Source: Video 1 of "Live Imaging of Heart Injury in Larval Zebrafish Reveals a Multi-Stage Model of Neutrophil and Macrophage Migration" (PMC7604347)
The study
The authors use a laser to make a small injury at the ventricular apex of the heart in living, anaesthetised zebrafish larvae 3 days after fertilisation. They then examine how the heart and the innate immune cells, neutrophils and macrophages, respond, and compare this with a tail fin cut.

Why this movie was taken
It is part of the basic description of the heart injury. Larvae are Tg(myl7:GFP), a reporter that labels heart muscle cells (cardiomyocytes) with GFP, shown here in grey. Beating hearts were filmed by epifluorescence and play in real time. The movie contains an uninjured heart and a lasered heart at 2 h post injury, apparently one after the other. The last frame is labelled "Tg(myl7:GFP) heart following laser injury"; the first frame has no label and is presumably the uninjured heart, but this is not certain. No clock or scale bar is visible in the two frames checked, and the frame interval is not stated.

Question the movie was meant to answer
How do the beating and the GFP signal of the heart muscle compare between an uninjured and a lasered heart?

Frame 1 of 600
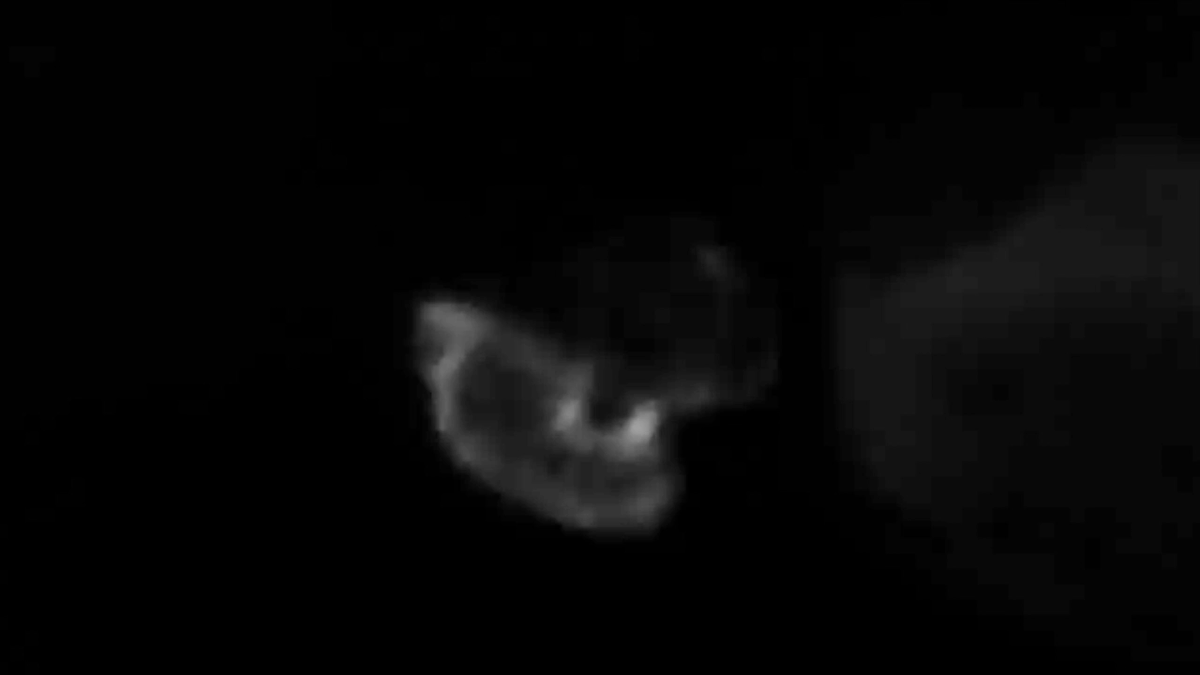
A 3-day-old zebrafish heart is a two-chambered pump. Blood enters the thin-walled atrium, crosses the atrioventricular canal into the thicker, more muscular ventricle, and leaves through the outflow tract. Each beat is set off by pacemaker cells at the atrial inflow. Excitation spreads between coupled cardiomyocytes, pauses at the canal, then crosses the ventricle, where calcium release drives shortening.

The myl7 promoter fills cardiomyocytes with GFP, so the signal maps the muscle and leaves blood dark. The ventricle is the strongly labelled chamber, its wall surrounding a darker lumen. The dimmer, rounded chamber between it and the faintly autofluorescent yolk is probably the atrium, whose thinner muscle likely lies partly out of focus. The brightest muscle lines the notch between the chambers, probably where wall folds overlap near the atrioventricular canal.

The experiment asks what a small apical laser wound does to this pump. GFP is stable, so a local gap by 2 h would suggest ruptured or lost cardiomyocytes, or bleaching by the laser, more than promoter shutdown.

This heart is presumably uninjured: the ventricular outline, including the probable apex at the end away from the outflow, shows no obvious GFP gap. One frame cannot reveal rate, contractility or beat phase.

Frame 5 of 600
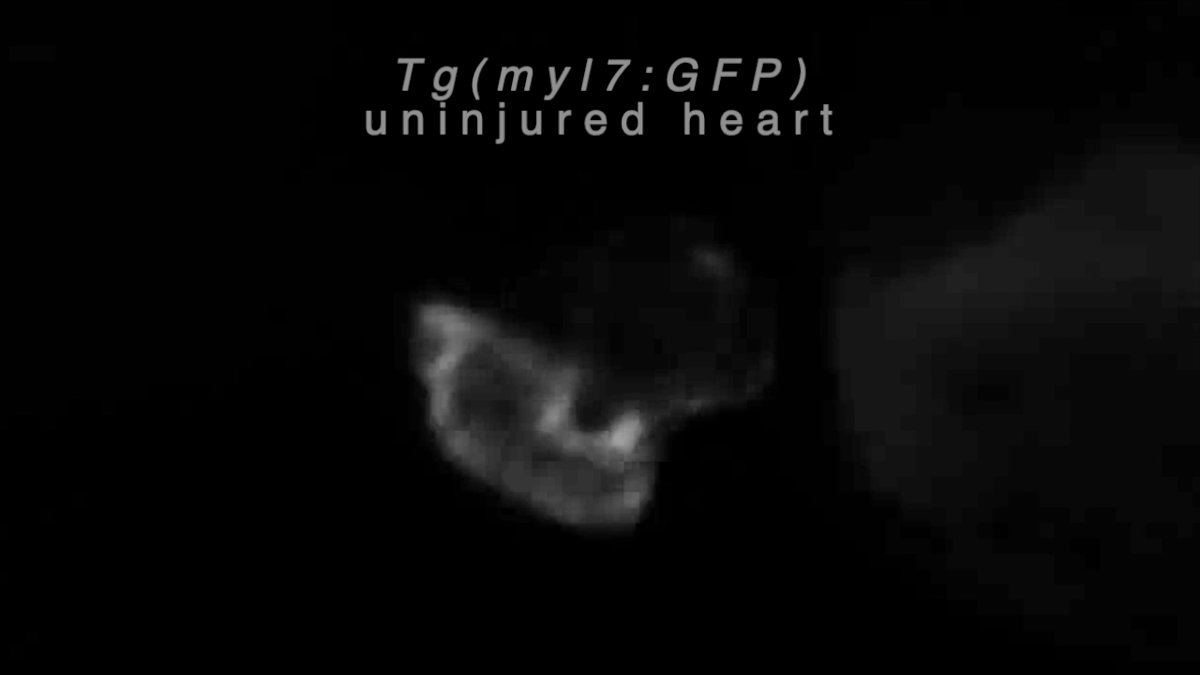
The ventricle is contracting, and by this frame it has almost finished its squeeze. Its free lower end, the probable apex, draws in toward the outflow side as the bright muscle at the atrioventricular notch shifts into the ventricle. The dark lumen also becomes smaller and less distinct. This inward movement fits ventricular systole: an action potential has reached the ventricular cardiomyocytes, calcium has entered and been released inside them, and sliding myofilaments are shortening the cells around the blood.

The first four frames repeat one image, so the steady start is not diastole and cannot be used to time it. The ventricle was probably already partly contracted when the record opened. The faint probable atrium keeps nearly the same outline, too dim to show whether it is refilling while the ventricle squeezes.

The caption now confirms that this is the uninjured heart, so the apex moving with the rest of the muscle is the baseline for the lasered ventricle.

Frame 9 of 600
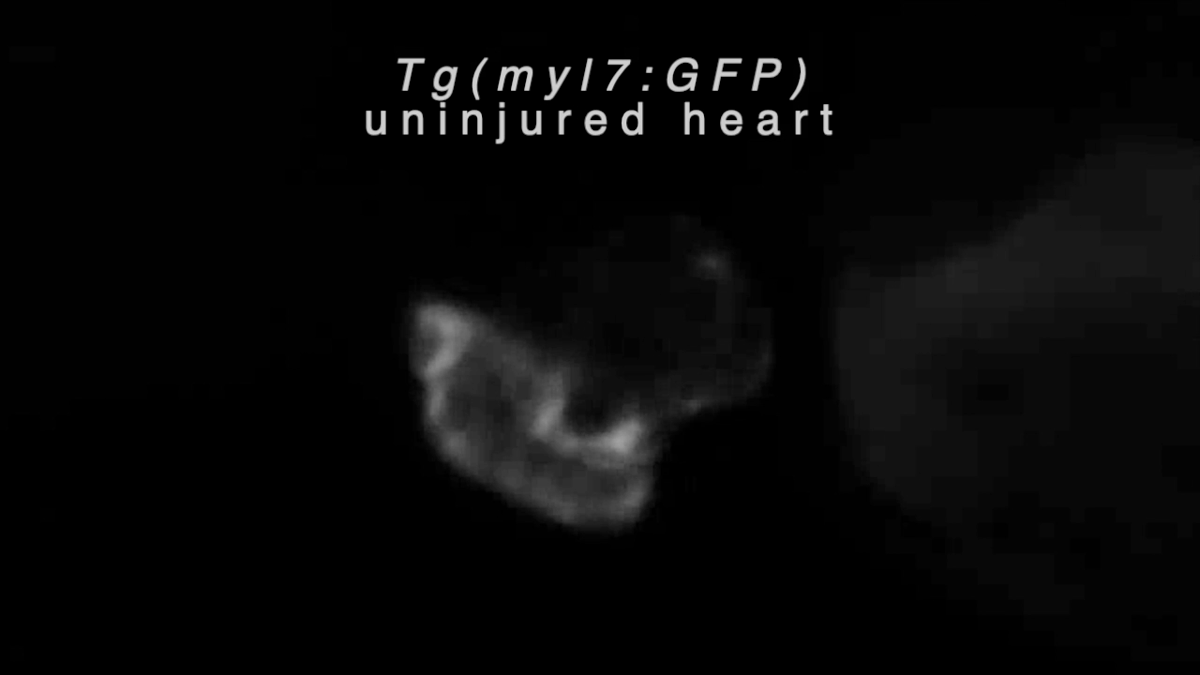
The ventricle is at the end of its squeeze and holding it. Its apical end stays where it was, and in one small step the wall near the outflow shifts slightly outward and the bright atrioventricular muscle changes from a compact patch to a thinner band that bridges the notch. The cardiomyocytes are probably still shortened, with calcium not yet pumped back into stores and out of the cells. The lumen does not enlarge, so ventricular relaxation has not visibly begun.

The probable atrium stays large and faint, as expected of thin muscle stretched around returning blood, and gives no sign yet of emptying into the ventricle. The chamber pair is therefore in the phase of the beat when the ventricle is smallest and the atrium fullest.

The ventricular GFP outline stays continuous, as expected for uninjured muscle.

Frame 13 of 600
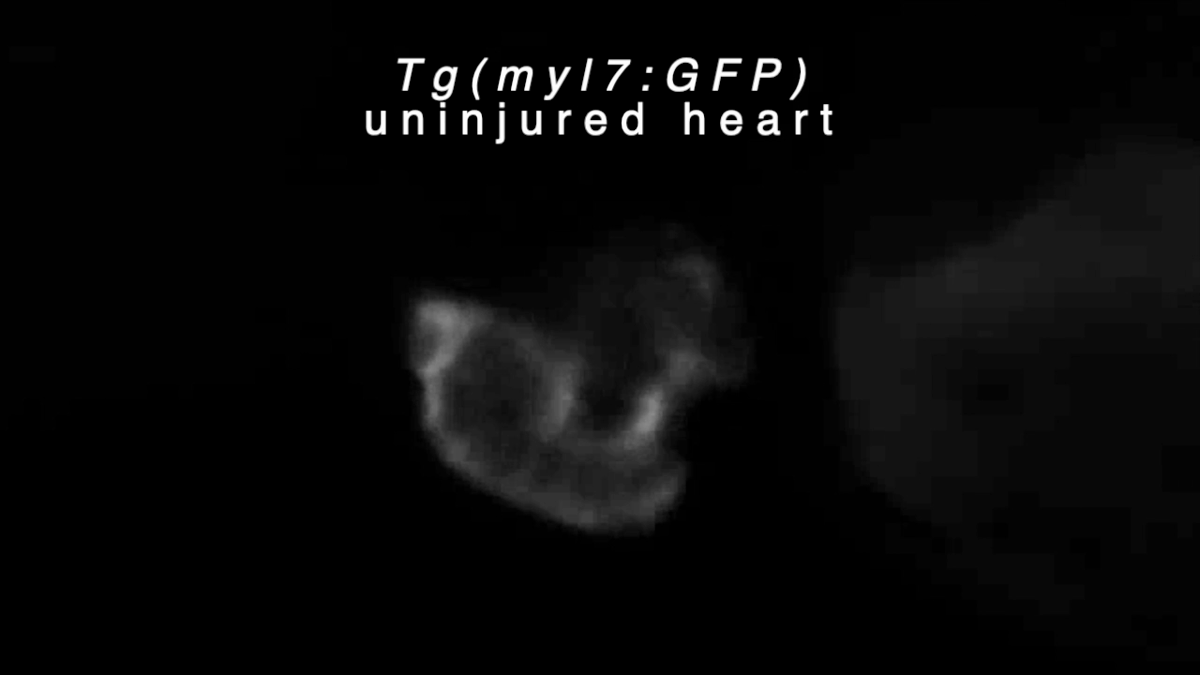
The atrium is contracting and pushing blood into a relaxing ventricle. The faint chamber next to the yolk pulls in its far wall and roughly doubles its GFP signal, as expected when atrial cardiomyocytes shorten and the thin wall thickens, packing more GFP into the light path, although movement into focus could add to this. In the same step the ventricular lumen becomes rounder and darker, its probable apex extends outward, and its wall signal dims, consistent with muscle being stretched thinner around incoming blood. The bright muscle at the atrioventricular notch swings more upright and is drawn toward the shrinking atrium.

This opposite change in the two chambers strengthens the identification of the atrium. Atrial excitation has presumably spread first, with the canal's conduction delay leaving time for filling. The change falls between two distinct exposures, with repeated frames on either side, so its speed cannot be measured.

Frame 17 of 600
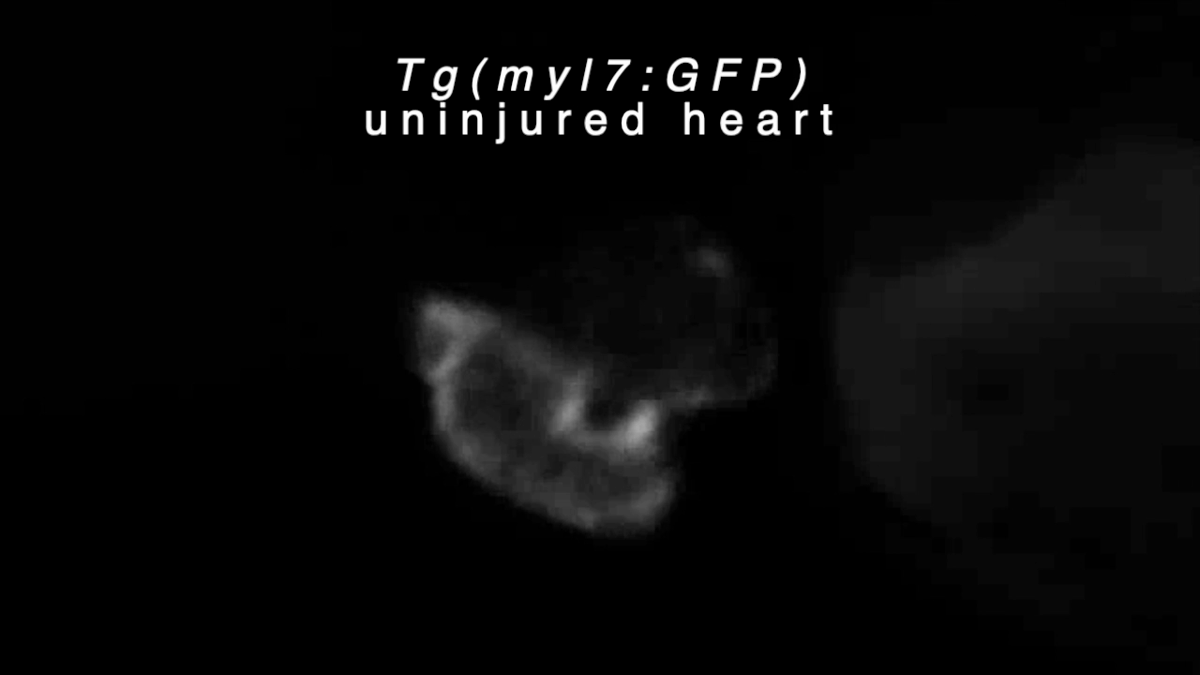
The beat is passing from atrium to ventricle. The atrial cardiomyocytes relax first: the atrium's far wall swings outward toward the yolk and its signal fades as the thin muscle stretches around returning blood, while the ventricle is still reaching its fullest size. The ventricle then begins to squeeze. Its probable apex and the canal muscle draw inward and the lumen narrows, while the outer wall and the outflow end stay nearly in place. This order fits excitation delayed at the atrioventricular canal and then released into the ventricular muscle, where calcium drives shortening.

The bright muscle at the notch resolves into two patches facing each other across a gap, then moves closer together with a brighter band joining them. I now read these as the two sides of the canal's muscular ring rather than overlapping wall folds. Their approach probably narrows the canal and helps limit backflow into the refilling atrium, although the endocardial valve tissue is unlabelled, so closure itself is not visible.

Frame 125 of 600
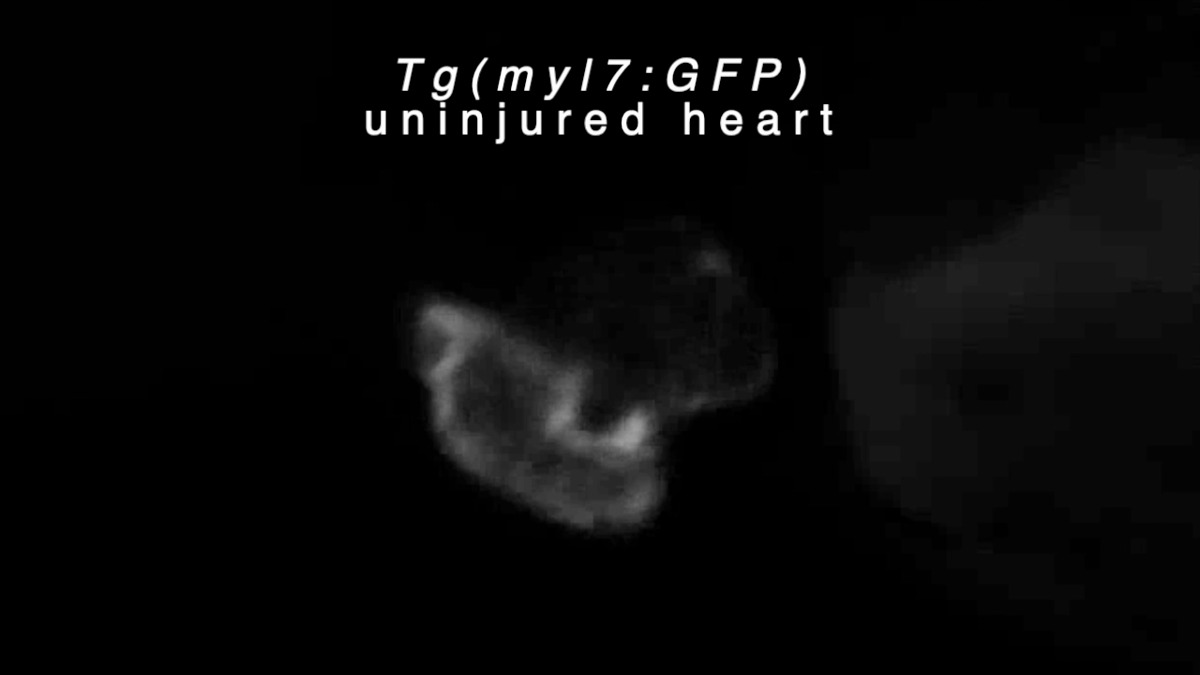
The uninjured heart is keeping a steady, ordered beat, one about every 15 frames. After several cycles the ventricle is again partway through its squeeze, with GFP brightness like that of earlier beats and a continuous wall out to the probable apex. Pacemaking, conduction and calcium handling are therefore probably stable, with no obvious loss of signal from bleaching.

The latest beat repeats the earlier order: the atrium shrinks and brightens while the ventricle fills, then enlarges and fades as the ventricle contracts. The two muscular sides of the canal stand apart with a dark gap during atrial emptying, and a bright band rejoins them in ventricular systole. This recurrence supports the canal reading, though the band could partly be muscle moving into focus.

The whole junction also moves into the ventricle, toward the opposite outer wall, as the apex is drawn up toward the outflow; the outer wall and outflow end move far less. As in mammalian hearts, this piston-like motion probably stretches the atrium and helps draw in returning blood. Apical muscle moving with each beat remains the comparison for the lasered heart.

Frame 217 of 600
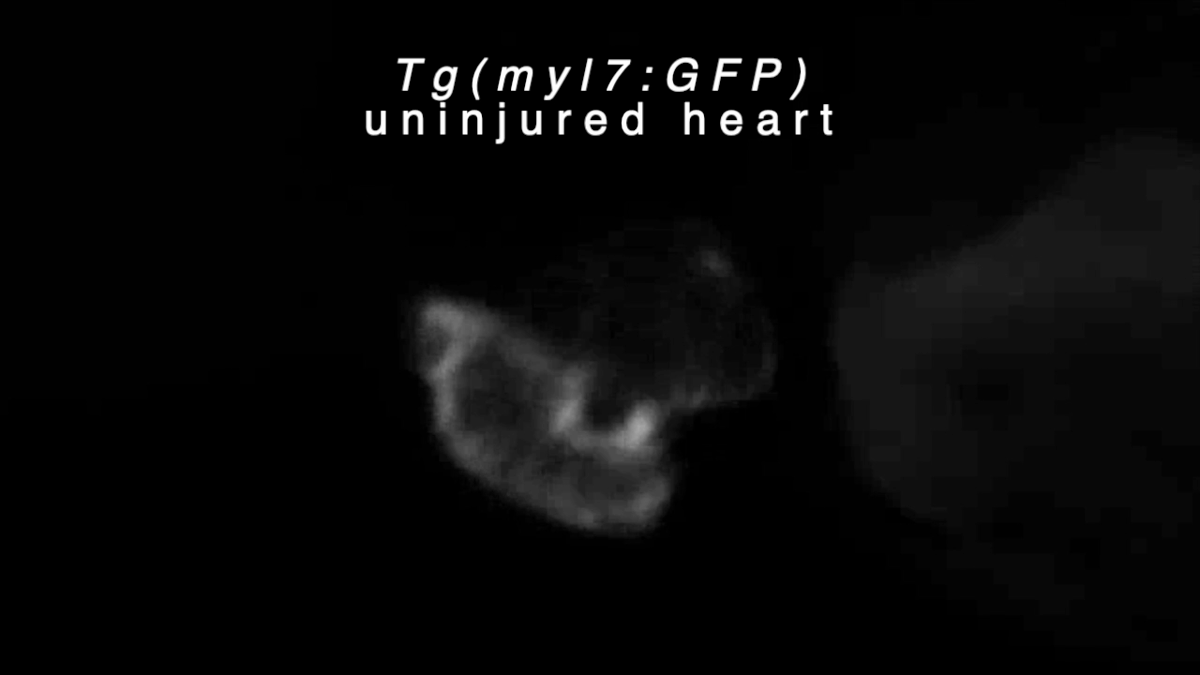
The uninjured heart is still cycling through the same beat, with no visible drift in wall continuity, GFP brightness or reach of movement. The ventricle in this frame is slightly less contracted than in the last one, which is a difference of phase, not weaker contraction: within each beat of this stretch it goes on to shorten as far as before.

The canal muscle may have its own turn in the sequence. As the atrium re-expands and the ventricle is still full, the two sides of the canal become brighter, more compact and slightly closer together, before the ventricular wall draws in. Slow-conducting canal cardiomyocytes are probably shortening between the two chambers, which would start narrowing the passage before ventricular pressure rises. Tilt or focus could contribute to so small a change.

Stable repetition, still about 15 frames per beat, suggests pacemaking and coupling are holding. Without a known frame interval this cannot be turned into beats per minute.

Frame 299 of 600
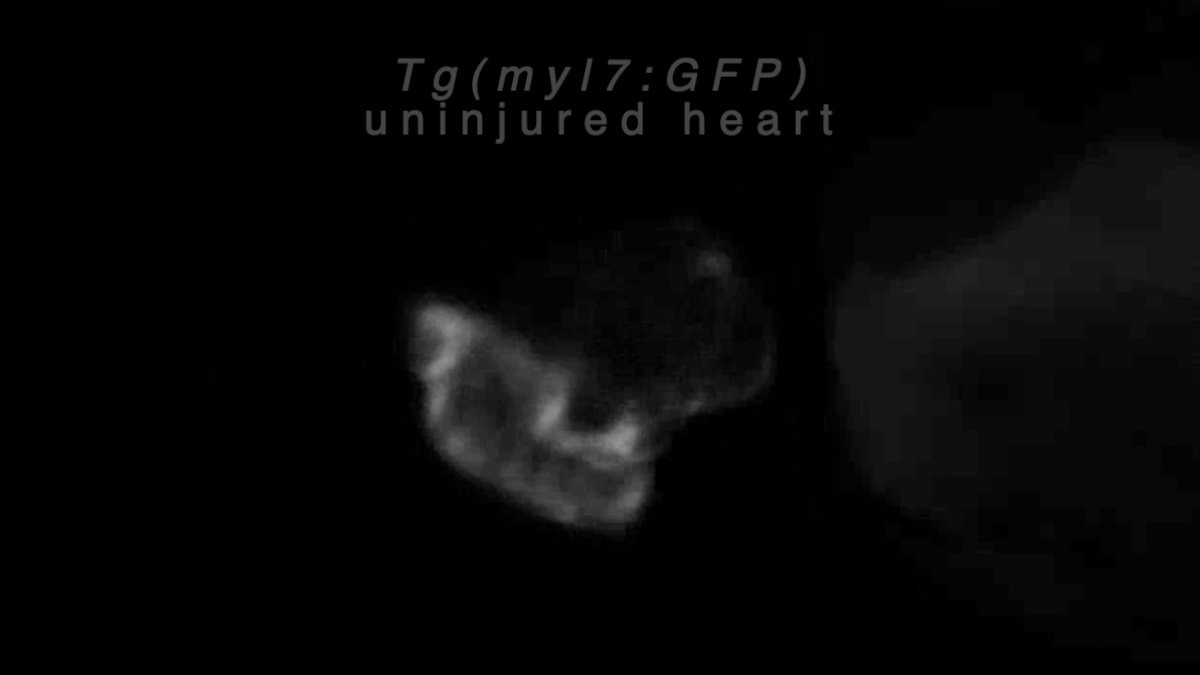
The uninjured ventricle is again in systole, further into its squeeze than in the previous frame. The probable apex is drawn farther toward the outflow, by a little over a tenth of the ventricle's length from its fullest position, the lumen is smaller, and the two sides of the canal lie closer together, joined by the bright band. Some of this is the ventricle swinging as a whole, since the wall just below the outflow shifts slightly outward.

The latest beat also shows the handover into filling. The ventricle's wall dims and its outline enlarges while the atrium's yolk-facing wall starts to indent, and full ventricular size comes with the smallest atrium. Ventricular relaxation therefore seems to overlap the onset of atrial contraction, although one exposure may blur the two. The ventricle enlarges only when the atrium is already brightening and shrinking, so atrial contraction probably drives much of the filling.

The GFP stays as bright while the caption fades, so the baseline is ordered chamber alternation with continuous apical muscle.

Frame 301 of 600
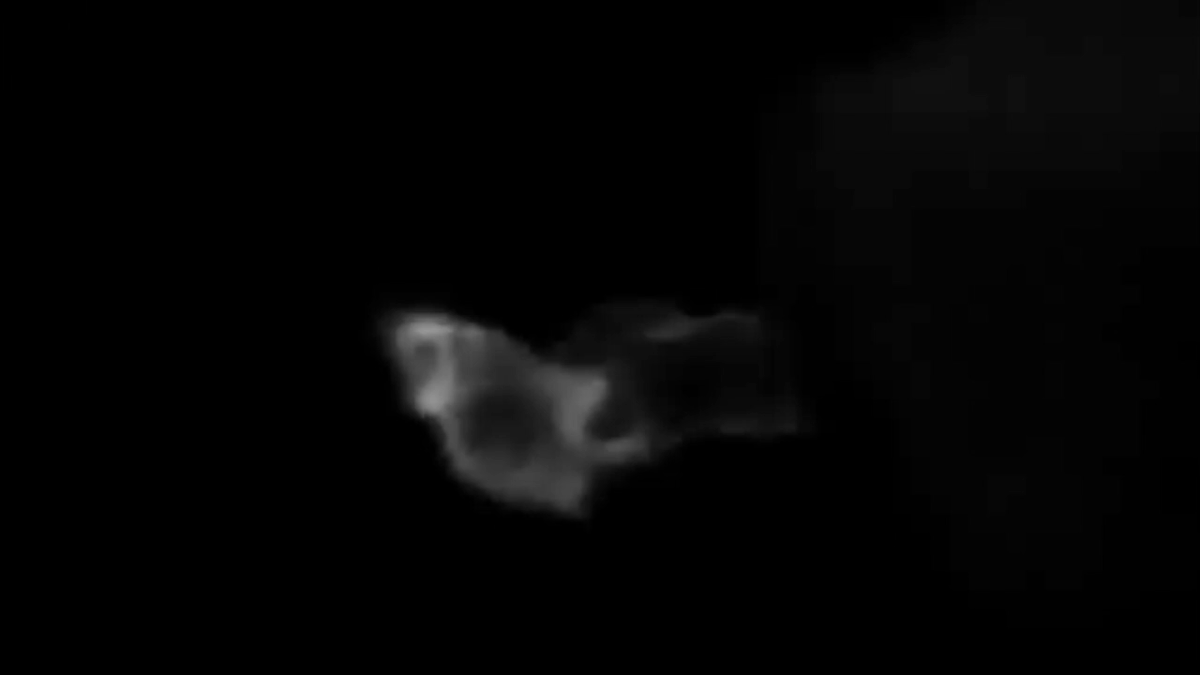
The uninjured heart ends its record moving from ventricular systole into filling: the probable apex extends outward and its wall dims, while the atrium's yolk-facing wall begins to indent, again overlapping ventricular relaxation with early atrial contraction.

The movie then cuts to a different heart, presumably the one lasered 2 h earlier, though no caption confirms it yet. The changes in shape are therefore differences between animals, views and beat phases, not responses over time. This heart still has both chambers, a dark ventricular lumen, and muscle on both sides of the probable canal. Its ventricle, however, ends in a blunt, angular edge where the previous heart had a rounded, bright-rimmed apex, and no fainter muscle can be made out beyond that edge. Apical cardiomyocytes may be ruptured or lost there, or still present but with GFP bleached by the laser; viewing angle or contraction could also explain it. The next test is whether that edge moves with each beat.

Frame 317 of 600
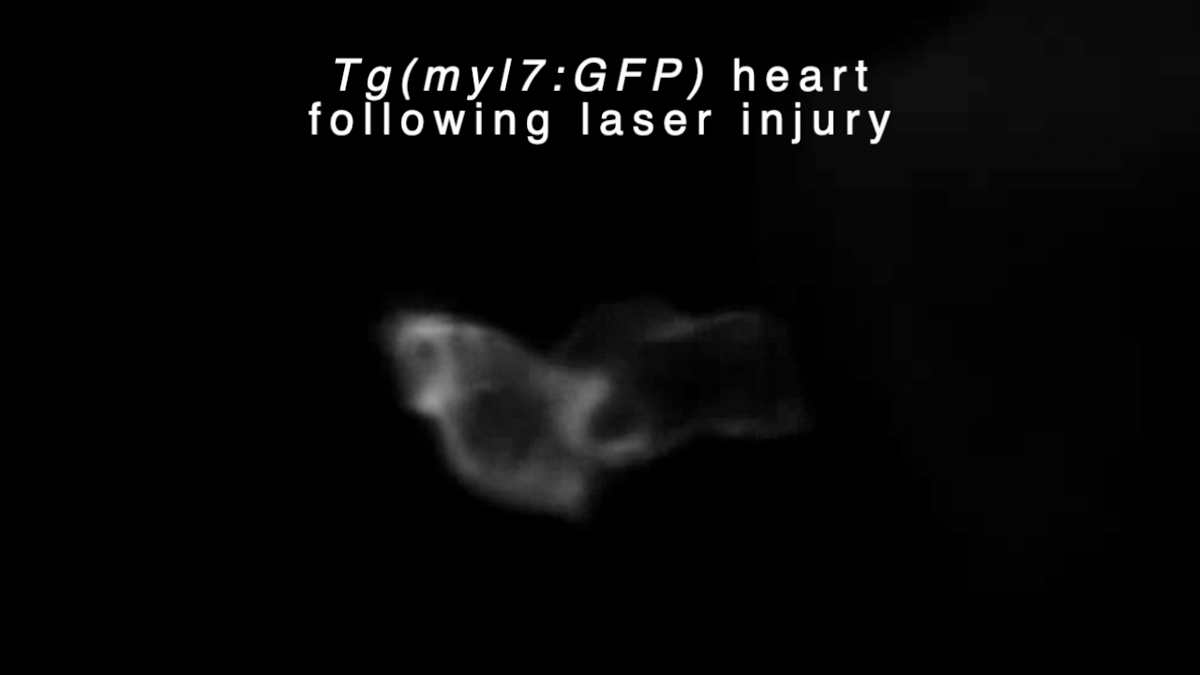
The lasered heart is still beating in order, atrium then ventricle, but its ventricle squeezes shallowly. The caption now confirms this is the injured animal. The blunt ventricular end first draws in while the lumen narrows. The atrium then brightens and its roof sinks as its muscle contracts, the ventricular lumen becomes rounder and larger, and a new squeeze begins by this frame. Excitation is therefore still starting in the atrium, crossing the canal and reaching surviving ventricular cardiomyocytes. The atrium's yolk-facing wall barely shifts, without the clear indentation seen in the uninjured heart, so the roof and the brightness are what show its beat.

The angular apical edge persists through this movement, so contraction alone does not explain it. Lost or bleached apical muscle, or viewing angle, remain possible. The edge moves by only about 5% of the ventricle's length, about half the uninjured apex's share, and this may be active, or the edge may be pulled by healthy neighbours.

A weaker pump would fit damaged, non-contracting apical muscle, though anaesthesia and differences between animals could contribute.

